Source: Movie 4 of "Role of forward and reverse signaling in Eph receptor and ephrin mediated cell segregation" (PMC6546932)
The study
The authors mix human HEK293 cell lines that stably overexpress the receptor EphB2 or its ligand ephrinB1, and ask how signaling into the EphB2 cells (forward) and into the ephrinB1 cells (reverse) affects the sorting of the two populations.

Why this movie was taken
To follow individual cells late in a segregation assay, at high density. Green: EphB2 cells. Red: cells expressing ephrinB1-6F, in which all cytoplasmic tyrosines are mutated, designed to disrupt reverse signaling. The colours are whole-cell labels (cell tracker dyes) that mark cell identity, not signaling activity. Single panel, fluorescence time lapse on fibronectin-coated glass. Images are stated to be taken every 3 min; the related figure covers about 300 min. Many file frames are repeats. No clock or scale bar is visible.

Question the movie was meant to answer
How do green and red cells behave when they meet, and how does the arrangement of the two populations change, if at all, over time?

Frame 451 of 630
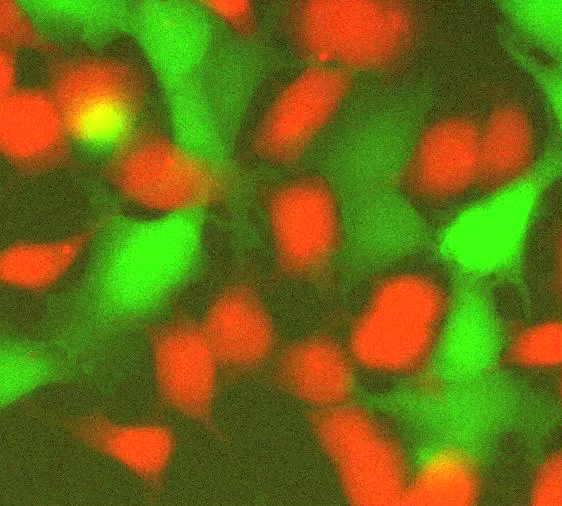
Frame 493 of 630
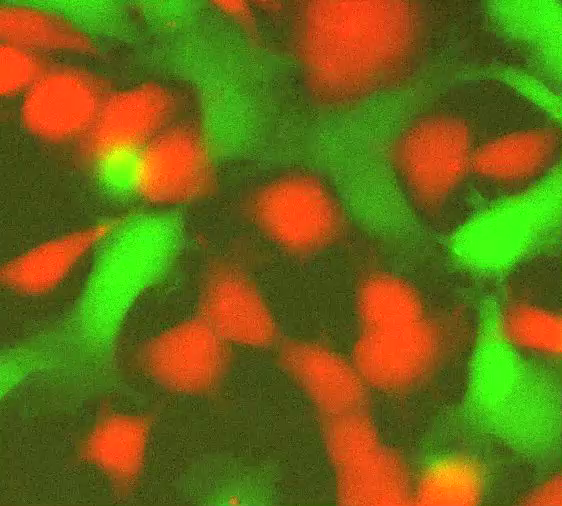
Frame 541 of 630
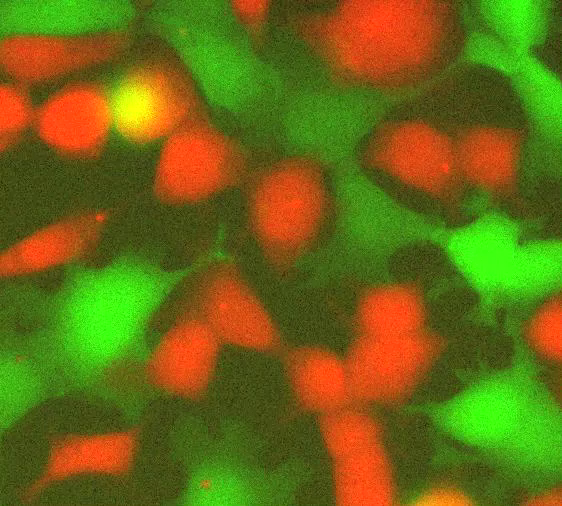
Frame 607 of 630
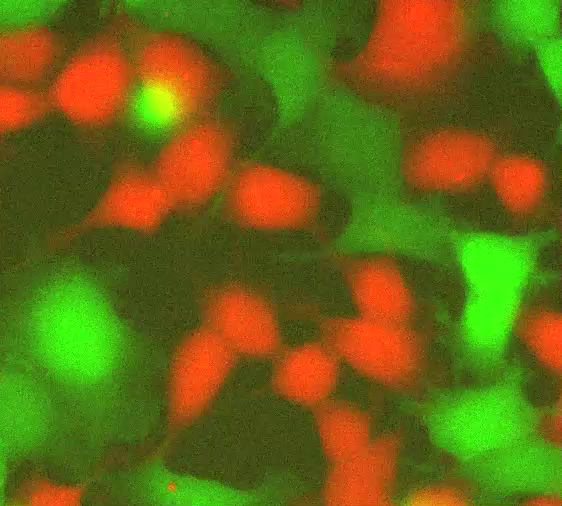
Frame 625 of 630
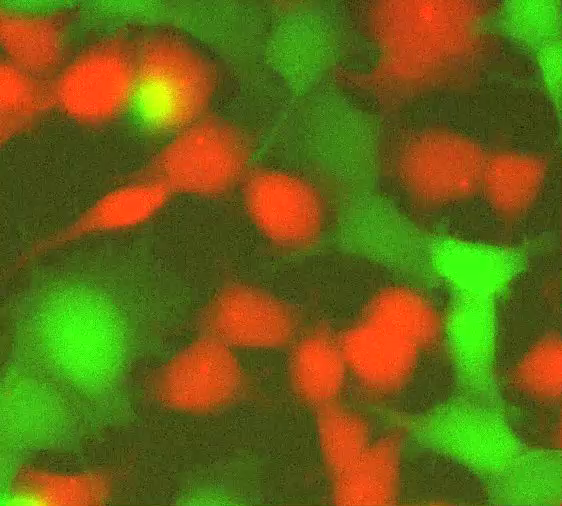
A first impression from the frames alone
An EphB2 cell carries a compact spot of ephrinB1-6F tracer that travels with it. Frames show: from about frame 493 a small, sharp spot of the ephrinB1-6F tracer lies within or on this EphB2 cell. It keeps roughly the same place relative to the cell body as the cell advances (541-571) and recedes (589-607), so it is carried and is not fixed to the glass. Known: EphB receptors and ephrinB ligands can be removed from contacts by trans-endocytosis, in which one cell takes up membrane from the other, and this helps turn adhesion into repulsion. Inference: the spot could be a bitten-off piece of an ephrinB1-6F cell, which would mean the 6F ligand still supports uptake into the receptor cell. Its uptake is not seen, because the cell enters the field with it. The notes do not mention it.

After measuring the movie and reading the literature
An EphB2 cell carries one red-dyed speck
One green receptor cell carries a roughly 2-micrometre speck of its neighbours' red dye, probably inside it, but the movie cannot show whether ephrin signalling, ordinary debris uptake or a stray dye grain put it there.

What cannot be tested comes first: this movie has no depth, no label for ephrin, no view of the uptake and no ephrin-negative control. It therefore cannot say why the speck is there.

When EphB2 and ephrinB cells meet, receptor and ligand can be drawn together into one cell. The first reader saw a red speck riding in a green EphB2 cell and asked whether it was a bite of an ephrinB1-6F cell.

The speck is real: one spot, one cell, 18 of 24 time points. It leaves the field at 511-523 and a matching spot returns. From 547 to 601 it holds a near-constant offset from the soma (SD 2-3 px) while moving about 30 px each way, so it is not on the glass. Two points cut against a simple story. The offset differs before the gap, and at f625 a sliver of soma is in the field without a spot. Both may be edge effects, but identity across the gap is inferred.

The reader missed the most useful feature. Green dye is reduced exactly at the speck in 18 of 18 time points, and none of 3,600 nearby control positions dips as far. Where a green cell merely overlies a red one, both channels stay high. Red-filled, green-excluding and carried is what a vacuole with red cargo would look like. Inside is likely, not proven. A second persistent spot in this movie and the one comparable spot in the wild-type movie show no consistent dip, so I claim a likely internal body for this one cell only.

The source is open. Red cells carry similar granules, free red bodies occur, and the paper's Fig. 3E shows many yellow bodies deep in EphB2 territory, away from the 6F border. These favour ordinary debris. Against that, green bodies over red cells form 10 tracks in the wild-type movie and 0 in the 6F movie, which forward-only transfer would also give; with one field each this is weak.

That 6F enters EphB2 cells is already in the source paper, in Fig. S1D-F, and truncated ephrinB1 supports forward trogocytosis elsewhere. Dyed cells also engulf one another without Eph manipulation. The speck itself is visible, unmarked, in Fig. 4B at 300 min.

Conclusion: the observation is confirmed and sharpened; the ephrin-specific reading cannot be decided from one speck. What is left as new is a single followed body, useful mainly as a reason to add a dyed ephrin-negative control.

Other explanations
1. Eph-driven trans-endocytosis/trogocytosis of ephrinB1-6F membrane (about 25%). For: EphB2 cells take up 6F into vesicles (Fig. S1D-F); tail-deleted ephrinB1 supports forward trogocytosis; 0 reverse tracks in the 6F movie. Against: Fig. S1 vesicles are small and multiple, this is one large dye-rich body; dye is not ligand; n = 1; contact unseen.
2. Debris stuck on or under the cell (about 20%). For: no z; free red bodies exist; yellow bodies in Fig. 3E; the mmc3 spot has no dip, so such bodies can lie over cells. Against: 18 of 18 green dips here, and fixed offset. A body under the cell could dent or shade it, so not excluded.
3. Autofluorescence or crosstalk (<5%). Against: green falls instead of rising.
4. Codec or display artefact (<3%). Against: 18 time points, moves with the cell, also in the printed Fig. 4B 300 min panel.
5. Dirt fixed to glass or camera (<1%). Against: it moves about 30 px and back.
6. Dye precipitate swallowed without any red cell (part of the generic category). Not excluded.

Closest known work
Nearest: PMC6546932 (source, opened by passages, all figures). Same cells; 6F shown in vesicles in EphB2 cells. Differs: fixed cells, ligand stained, small multiple vesicles. Left as new: only that one large dye-bearing body can be followed live in one EphB2 cell for at least 84 file frames (f529-613, 15 time points).
PMC6781437 (Gulp1 trogocytosis, opened by passages): live forward trogocytosis of C-terminally truncated ephrinB1 into EphB2 cells, bi-directional for full-length pairs. Differs: tagged ephrin, HeLa/U251, uptake seen.
PMC5836524 (Eps15R/clathrin, opened by passages): EphB2/ephrinB1 trans-endocytosis needed for repulsion. Differs: molecular study.
PMC6695441 (non-professional phagocytosis, opened by passages): red-dyed cells inside green-dyed cells in all 21 normal-tissue lines with no Eph manipulation. Differs: whole cells, heat-killed in the intervention group.
PMC9316567 (cell-projection pumping, opened by passages): punctate dye transfer between co-cultured cells. Differs: fibroblast/cancer cells, mainly lipophilic dyes.
PMC5550979 (same dye assay, opened for uptake terms): only the dye-labelling method matched.

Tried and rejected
Correction: my first report gave 17 time points; the count is 18 (17 have DoG above 40, one has 33).
Low-threshold counts (DoG>9: 26 and 34 red-in-green tracks) mixed faint granules, a red process crossing green cells and linking jumps, so I do not use them as rates. At DoG>20 with at least 3 points: main 2 red-in-green, 0 green-in-red; mmc3 3 red-in-green (2 of them a process), 10 green-in-red: too few, one field each, to compare 6F with wild type. I earlier used the mmc3 green bodies as evidence for generic uptake; their absence in the 6F movie cuts the other way, and whether they are internal is not shown.
The hole detector did not follow one hole throughout. I suspected the green dip was colour mixing; the overlap, luma and sham tests argue against it. A first detection script returned no output and was replaced.

